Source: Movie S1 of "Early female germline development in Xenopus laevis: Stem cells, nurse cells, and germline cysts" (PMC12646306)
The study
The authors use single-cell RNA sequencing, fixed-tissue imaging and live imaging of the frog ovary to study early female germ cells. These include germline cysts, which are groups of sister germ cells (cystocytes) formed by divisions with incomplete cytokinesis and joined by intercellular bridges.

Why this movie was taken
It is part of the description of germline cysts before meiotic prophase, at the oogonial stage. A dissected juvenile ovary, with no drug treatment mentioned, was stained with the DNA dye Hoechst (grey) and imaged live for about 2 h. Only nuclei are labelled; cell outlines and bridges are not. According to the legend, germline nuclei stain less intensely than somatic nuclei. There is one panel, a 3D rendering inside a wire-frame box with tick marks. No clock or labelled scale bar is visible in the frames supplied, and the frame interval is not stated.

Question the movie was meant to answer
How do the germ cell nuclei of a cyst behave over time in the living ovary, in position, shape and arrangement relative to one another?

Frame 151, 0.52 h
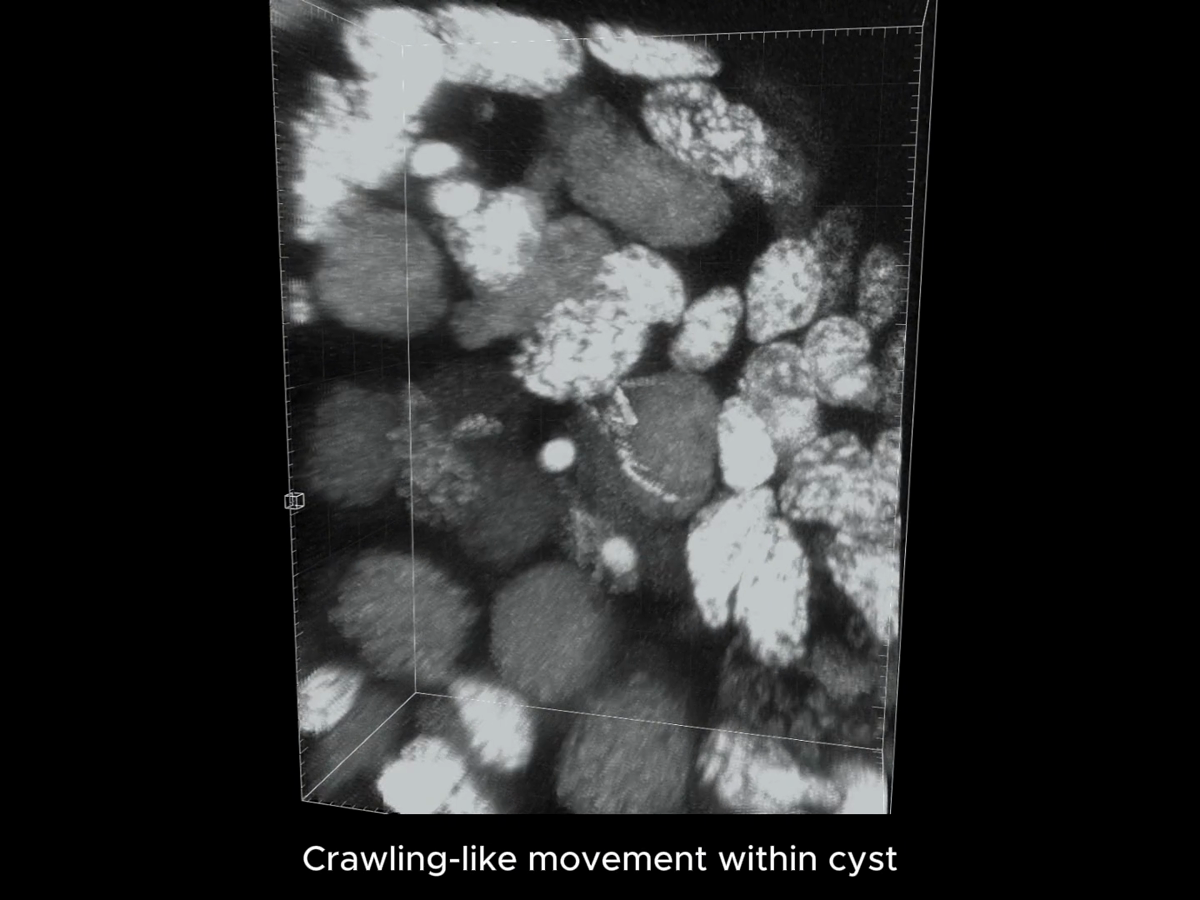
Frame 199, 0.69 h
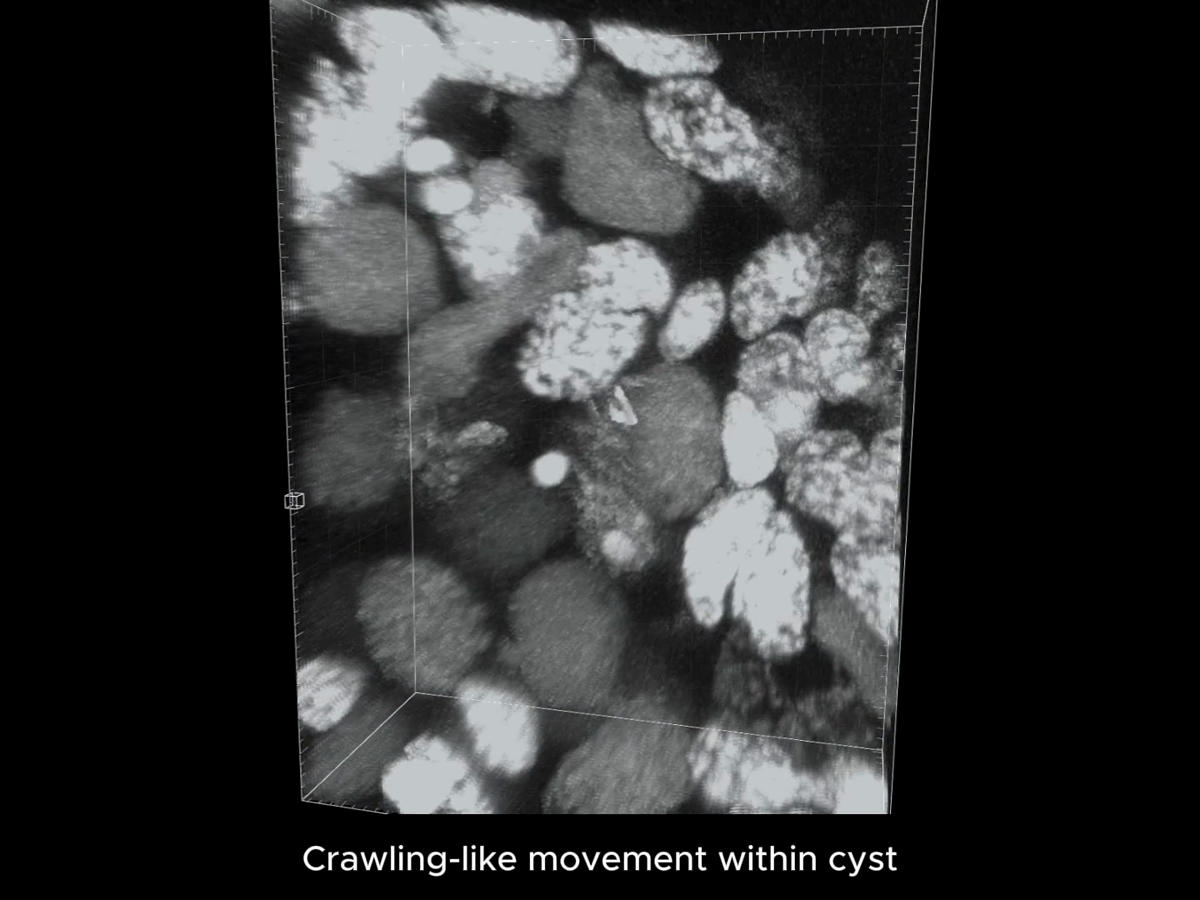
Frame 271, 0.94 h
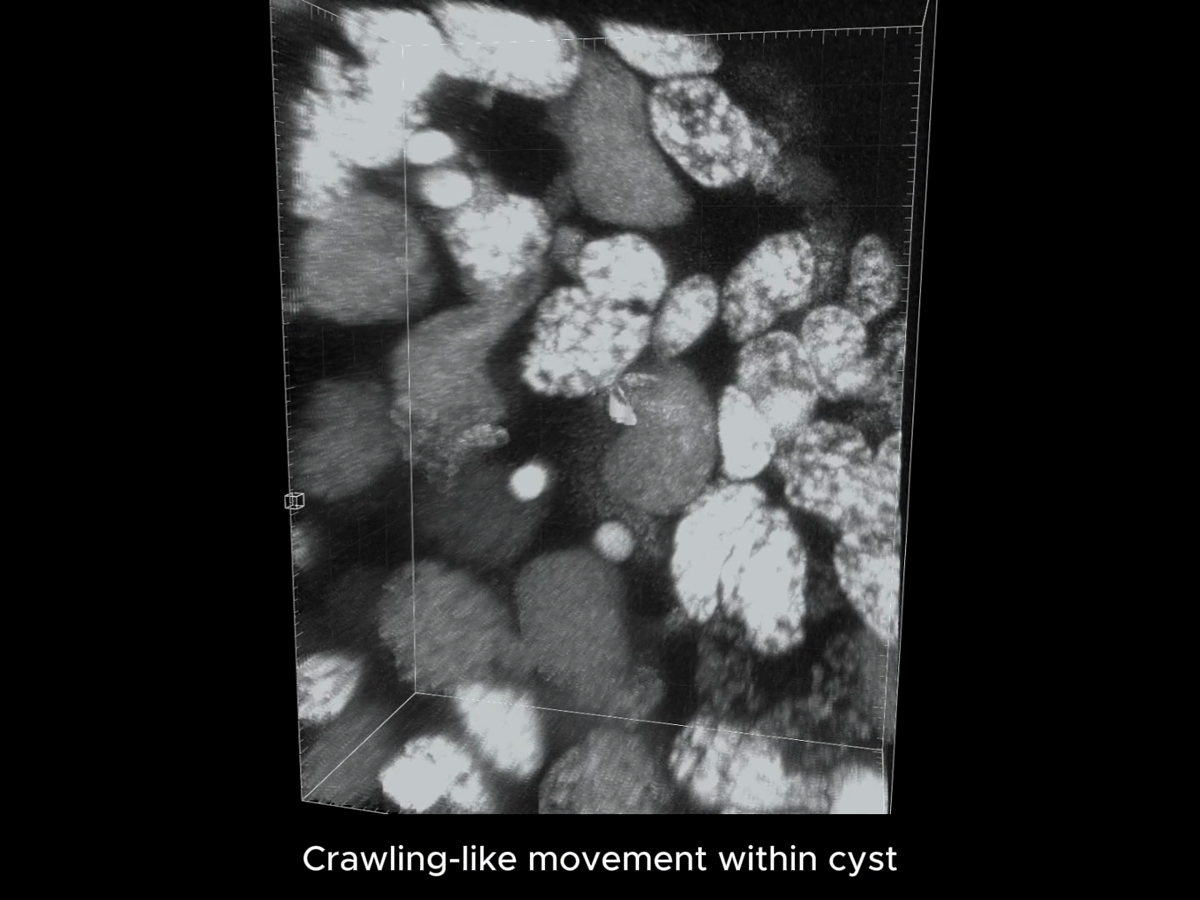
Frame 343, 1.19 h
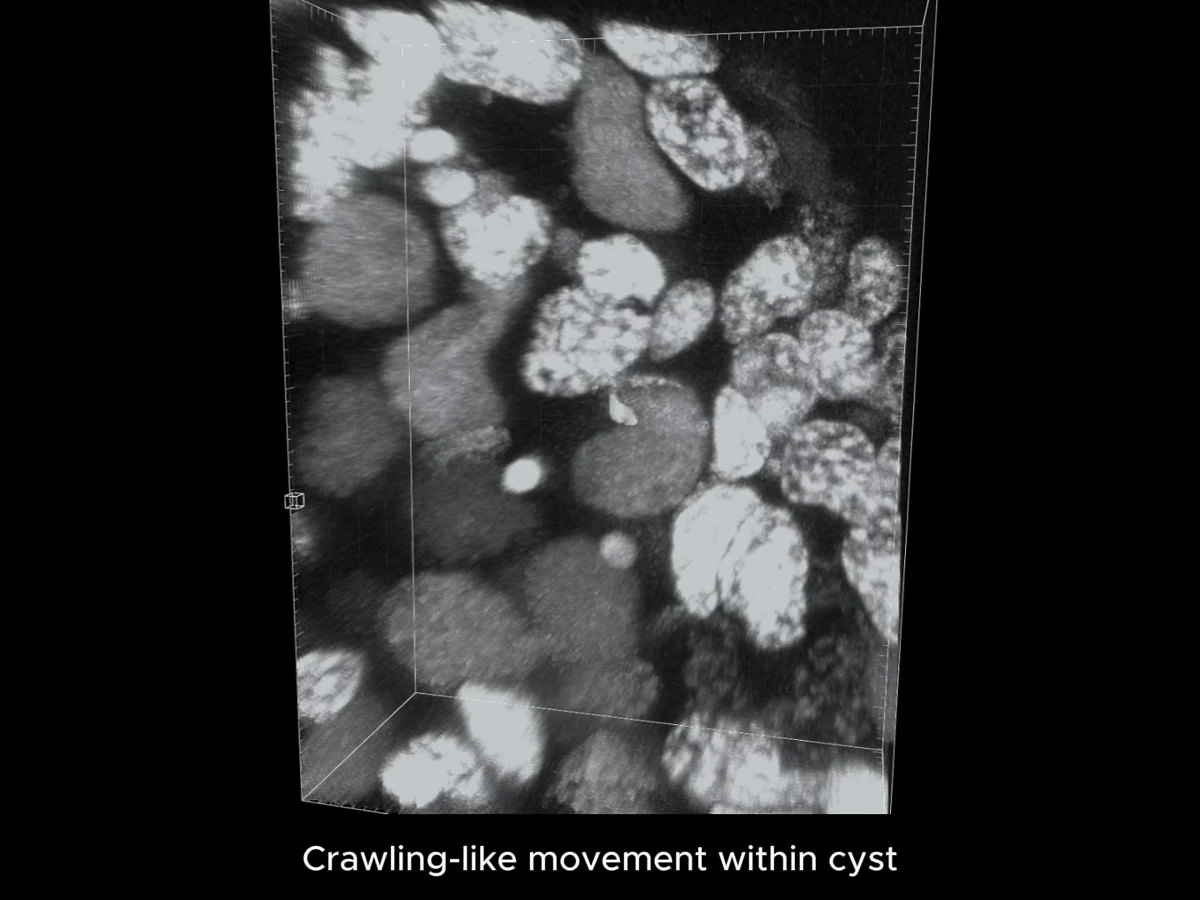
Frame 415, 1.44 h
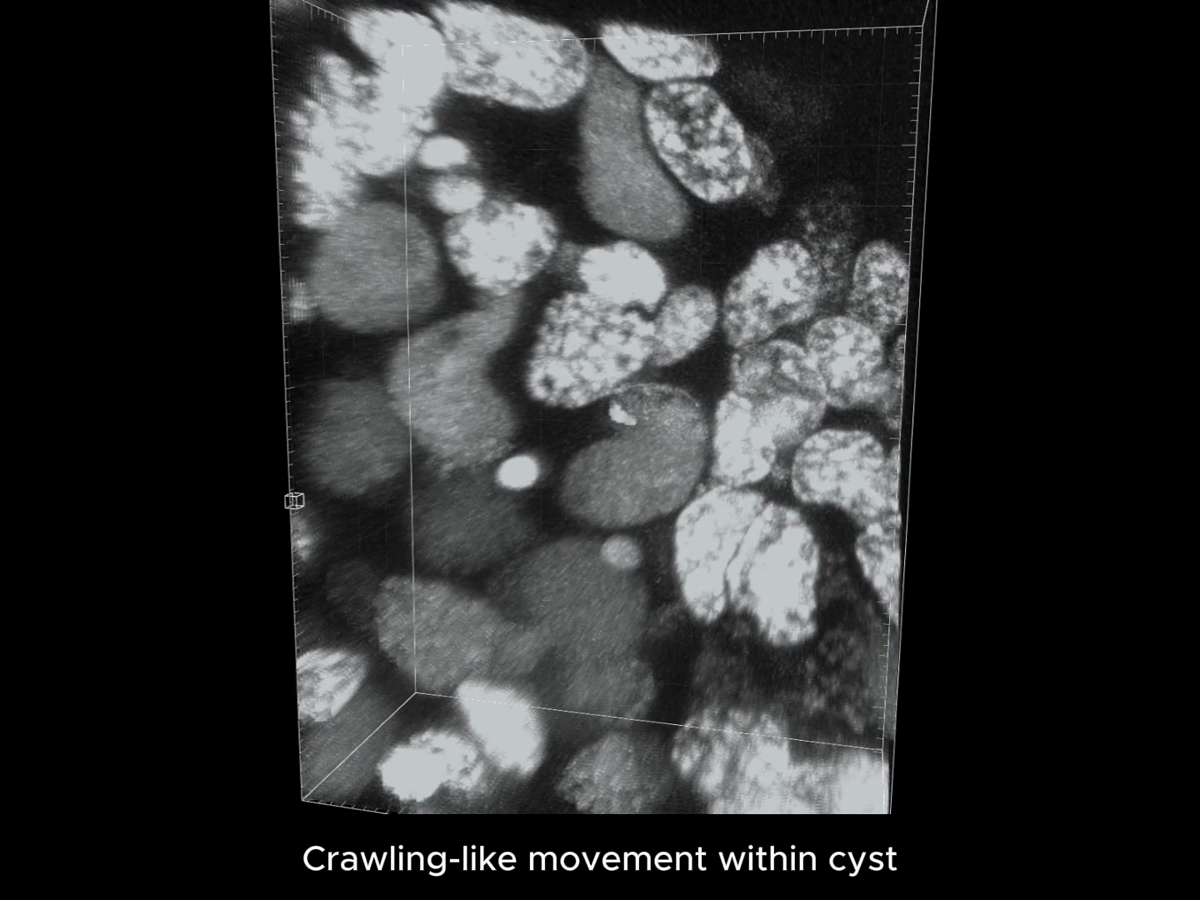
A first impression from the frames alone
A germ nucleus squeezes through a somatic gap in stages: front first, narrow tail, stall, then tail release. Seen: the nucleus sends a tapered front through the gap, its bulk gathers beyond it by about 0.94 h, an arm stays in the gap to about 1.5 h, and the arm is drawn in by about 1.7 h. Known from other work: migrating cells can deform soft nuclei through constrictions using actomyosin or microtubule motors. Inference: a soft oogonial nucleus is pulled or pushed through, with a separate late step that frees its rear. A bridge or adhesion holding the rear could explain the stall. Hoechst alone cannot separate whole-cell crawling from nuclear movement inside a cell.

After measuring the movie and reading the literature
Frog germ nucleus stretches past neighbours; pause unproven
In a living young frog ovary, one germ-cell nucleus stretches into a ribbon as it moves past brighter neighbouring nuclei, but the pause before its tail comes free is at least partly because the tail is hidden by a neighbour.

The tests that would settle a squeeze, namely raw depth, nuclear volume and cell outlines, cannot be run on this rendered movie. The one test of the stall that could be run went against it.

What is seen is one event: of the two nuclei the authors outline, one moves past bright somatic nuclei. It starts as a broad disc beside its border partner, sends out a blunt front, becomes a dumbbell and then a ribbon, and gathers beyond them. A kymograph moving with the flanks shows front exit at frames 133-193, fast apparent rear retreat at 241-289, a near-flat trace at 289-457, and a second retreat at 457-505.

The flat part is not a proven stall. During it, pale signal shows on both sides of one flanking nucleus's lower end, so the arm overlaps that nucleus in projection. The contact sector shrinks steadily from about 45-115 degrees to 65-90 degrees. The rear was probably still being withdrawn, and the late 'release' is largely its emergence from overlap. A true snag remains possible, because the retreat does speed up after frame 457. The same overlap means the nucleus may pass over or under its neighbour rather than through a gap. The main gap is already dark by frames 259-271.

Two further corrections apply. A small grainy body stays in the gap and may inflate the early rear position; its texture favours a different nucleus over a shed piece. Matching the paper's stamped panels by eye gives about 67 minutes for the movie, so the supplied times are probably too long.

The cause is untested. The projected gap narrows before the front exits, so neighbours could be pressing the nucleus out. A bridge or adhesion tether has no positive evidence. Movie S2 shows no equivalent on sixteen frames, but its cells are mostly in mitotic prophase.

The source paper shows this very nucleus, elongated and later rounded, in Fig. 3B and Fig. S4C as a crawling cystocyte, and suggests motility stretches cysts. The nearest other paper I opened reports nuclear deformation in confined, migrating mouse primordial germ cells. What remains new is modest: one projected example of strong nuclear deformation during oogonial movement in a frog ovary. Raw z-stacks with a membrane label would decide whether there is any squeeze or stall.

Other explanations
1. True lodging of the tail followed by release (about 0.25). For: plateau of about 28 timepoints, then faster retreat. Against: steady loss of contact during the plateau.
2. Passive squeezing out by converging somatic cells (about 0.3, as a cause of the movement; compatible with the main account). For: projected gap more than halves before the front exits. Against: projection only; flank drift or the nucleus leaving could give the same.
3. Active pull or push by the migrating cell (about 0.5, as a cause). For: directed movement and the authors' crawling description. Against: no cytoskeleton or membrane label, no inhibitor.
4. Two nuclei at different depths or z drift mimicking one mover (about 0.12). For: overlap, clipped somatic caps, and bulk brightening from about 120 to 150 while a neighbour stays at 111-128. Against: trace continuous at each timepoint.
5. Pinched-off nuclear piece left in the gap (about 0.08). For: continuous with the rear until about f241. Against: grainier texture and slow fading fit another nucleus at another depth.
6. Tail held by a bridge or adhesion (about 0.07). No positive evidence, and the stall it explains is doubtful.
7. Nucleus moving inside a stationary long cell (about 0.15). Not excluded.

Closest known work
Nearest opened: PMC12998503 (passages): migrating mouse primordial germ cells show nuclear deformation in confined tissue, with nuclear aspect ratio tracked over time and rare nuclear splitting. Same: germ-cell nuclei deform strongly while moving between other cells. Differs: mouse, migratory stage, not a cyst in an ovary. Left as new: only one projected example in a frog oogonial nucleus.
PMC12646306 (source, opened): same event shown as crawling, without the shape measurements.
PMC11338266 (opened, passages): cancer-cell nuclei in hydrogel constrictions, pulling plus pushing forces; same physics, different cells.
PMC13226715 (opened, passages): mouse ovary live imaging, blebbing; no squeezing in the passages read.
PMC11652221 (could not be opened; known by title and citation): motility against bridges sets mouse cyst size.
PMC6627020 and PMC10617605 (abstracts only): stepwise nuclear deformation in pores; worm P-cell nuclear passage.

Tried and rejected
Stall as a simple measured fact: withdrawn after the occlusion test. Repeated frames as the cause of the pause: rejected (97 changing timepoints). Flank drift as the sole cause of the rear trace: rejected, since the path moved with the flank midpoint. Arm-width profiles and the nucleus-to-A minimum distance: unreliable, because blurred somatic rims pass the pale threshold; no neck width is claimed. Micrometre sizes: no labelled scale. Shed nuclear fragment: not favoured on texture. Ten literature searches found no earlier report in gonadal cysts, within open papers only.

